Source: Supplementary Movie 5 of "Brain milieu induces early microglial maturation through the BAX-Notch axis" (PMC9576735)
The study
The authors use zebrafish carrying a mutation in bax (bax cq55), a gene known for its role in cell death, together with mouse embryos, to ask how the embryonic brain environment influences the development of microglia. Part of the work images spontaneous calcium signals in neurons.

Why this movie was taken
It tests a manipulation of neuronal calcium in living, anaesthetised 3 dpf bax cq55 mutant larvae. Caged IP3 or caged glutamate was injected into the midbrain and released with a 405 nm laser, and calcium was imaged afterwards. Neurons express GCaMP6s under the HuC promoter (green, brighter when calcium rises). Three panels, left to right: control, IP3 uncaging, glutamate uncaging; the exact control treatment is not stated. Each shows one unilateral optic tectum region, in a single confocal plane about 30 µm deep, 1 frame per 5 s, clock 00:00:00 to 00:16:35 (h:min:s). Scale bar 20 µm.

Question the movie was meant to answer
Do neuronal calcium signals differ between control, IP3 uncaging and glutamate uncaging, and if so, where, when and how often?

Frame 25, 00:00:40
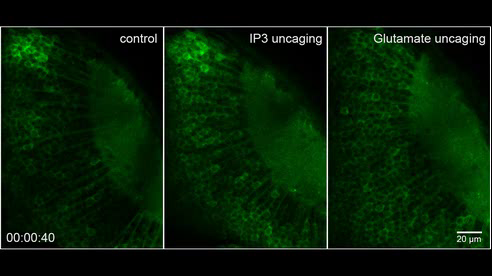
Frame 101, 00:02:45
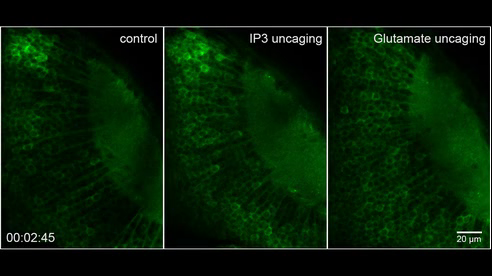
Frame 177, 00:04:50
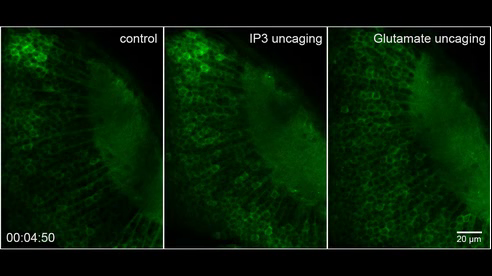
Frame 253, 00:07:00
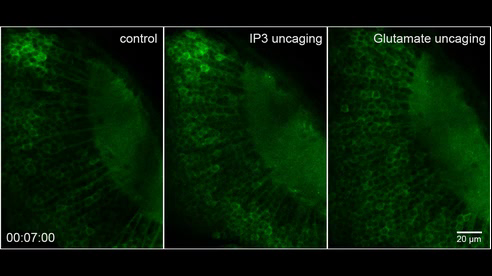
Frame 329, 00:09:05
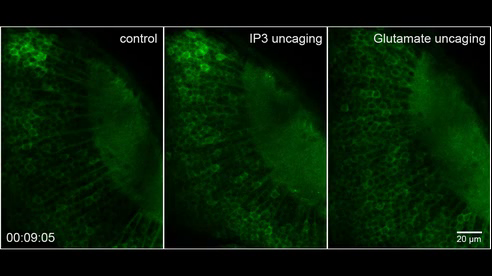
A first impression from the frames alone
Two spatially separated sets of neurons exchange calcium activity in opposite phase for the whole movie. Seen: the border set rises jointly near 00:00:35, 00:02:55, 00:04:30, 00:05:50, 00:07:10 and 00:08:55, and the deeper set is high in between. The exchange continues weakly to the end, and most other cells stay flat. Known: tectal neurons form spontaneous assemblies whose members fire together, which explains the joint rises but not a sustained exchange over tens of seconds. Inference: mutual inhibition with slow fatigue, a flip-flop circuit, could produce it in this young tectum. Independent IP3-driven ER cycles should drift out of phase. Whether uncaged IP3 started it is unknown, because there is one larva and no pre-uncaging baseline.

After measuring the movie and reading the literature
Two tectal cell groups take turns being active
In the brain of one young zebrafish larva, two small intermixed groups of nerve cells (about five and three cells) take turns lighting up over 16 minutes, more than chance or image movement would produce, for a reason not yet tested.

First the limits. This is one larva, no test of cause can be run on it, and no other IP3-uncaged fish is available. One direction of the exchange is not above chance.

The first reader saw two groups of neurons in the IP3-uncaged tectum trading activity. The pixels bear this out. Set A is a soma at the neuropil border, a doublet about 30 µm away and two further dimmer cells. Set B is a deeper soma with two partners nearer the neuropil, one only about 12 µm from the A doublet. A rises at the times listed and B is mostly high in between. After removing motion, overall brightness and neuropil, A and B correlate at -0.45 to -0.67, with the same sign in each third of the movie. Inactive neighbours do not follow. When cells were grouped blindly, A against B was the most negative of 78 module pairs (r -0.74, family-wise p 0.002), and all 13 opposed cell pairs found in the first half stayed opposed in the second. The sets are both on, and both off, less often than in any time shift, at every threshold tried. A neuropil band follows A.

What does it mean? A fell at 17 of 17 distinct B onsets, but B fell at only 8-9 of 12 A onsets, no more than chance, and the intervals are irregular. Competition between two assemblies is the simplest reading, but a symmetric flip-flop is only partly supported. Opponent input from retina, eye movements or a hindbrain alternator would look the same at one image per 5 s. Retinal waves are slower, with ON and OFF usually together. GABA responses in the tectum most likely become hyperpolarising only later, which makes mutual inhibition at 3 dpf surprising or wrong.

Repeatability is weak: 0 of 2 other movies show it. Single opposed pairs in DMSO, nemadipine and glutamate panels reach p<=0.01, but DMSO and glutamate fail the half-against-half test and nemadipine rests on one large transient plus drift. The control has too few active cells. The IP3 panel itself holds a second, slower opposed pair.

The paper counts active neurons. Supplementary Fig. 6e circles three cells matching set A rising together, but marks neither set B nor the exchange. Tectal assemblies (PMC6021757) and slow hindbrain alternation are known; what remains new is sustained opposition of two interleaved tectal groups, in one fish. Romano 2015 was not opened and should be checked first. The decisive step is faster imaging of several larvae before and after uncaging, in darkness, with eyes removed or GABA-A blocked.

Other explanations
1. Shared opponent input, about 40%: ON/OFF or direction-opponent retinal afferents under stray or laser light, eye movements, or the hindbrain ARTR. For: the optokinetic response is established by 3 dpf; the neuropil band fits afferents as well as dendrites; the ARTR alternates slowly. Against: 0.01% tricaine; the ARTR passage read lists activity outside the tectum. Not excluded; no test possible here.
2. Retinal waves, about 5%: right age (66-84 h) and they reach the tectum, but mean interval is 107-131 s and ON/OFF terminals are usually co-active. A switches faster and B is opposite.
3. Independent IP3-driven cycles, about 2%: time shifts model this, and the blind module test gives p 0.002.
4. Motion, focus or compression, about 2%: regression strengthens the effect; inactive neighbours do not follow.
5. Chance from picking pairs, about 1%: blind modules and split-sample both pass. Caution: single module pairs in DMSO, nemadipine and glutamate also reached p<=0.01, so the p value alone is not proof; DMSO and glutamate fail split-sample and nemadipine rests on one large transient.

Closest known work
Nearest opened: PMC6021757, a review of spontaneous tectal assemblies: compact, attractor-like, persisting after late enucleation, with events and correlations changing abruptly between 2.5 and 3 dpf. Same: co-active tectal groups at this age. Left as new: sustained opposed activity of two interleaved groups in one tectum (1 larva).
Romano et al. 2015 (Neuron), described there: not opened, not returned by searches. From memory it discusses competition among assemblies: a lead, and the likeliest precedent.
PMC4841782 (opened) and PMC10171858 (abstract only): slow alternation of the hindbrain ARTR. Same: slow switching between opposed populations. Differs: hindbrain, not interleaved tectal cells.
PMC10030118 (opened): localised tectal bursting from recurrent interactions; no antiphase in passages read.
PMC5025778 (opened): retinal waves at 2.5-3.5 dpf reach the tectum; slower, no opposed tectal sets found.
PMC6161857 (opened), PMC8075578 (opened): assembly emergence in a model, and 4-15 dpf activity; no alternation in passages read.

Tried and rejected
Motion, global brightness and neuropil: regressed out, anticorrelation strengthens. Focus wobble: neighbours flat. Pair picking: the first screen overstated the evidence because pairs share cells; replaced by blind modules and split-sample. My earlier '24 of 24 B onsets' counted shared events twice; it is 17 of 17 distinct times. My earlier remark on the panel-wide minimum was wrong: the most negative pair, -0.68, does pass it, while the strongest A-B single pair, -0.64, does not. Regular oscillator: autocorrelation too weak. DMSO and nemadipine pairs: late slow shifts or one transient. Glutamate pair: weak candidate. A check crashed and was fixed; search 39 was refused.

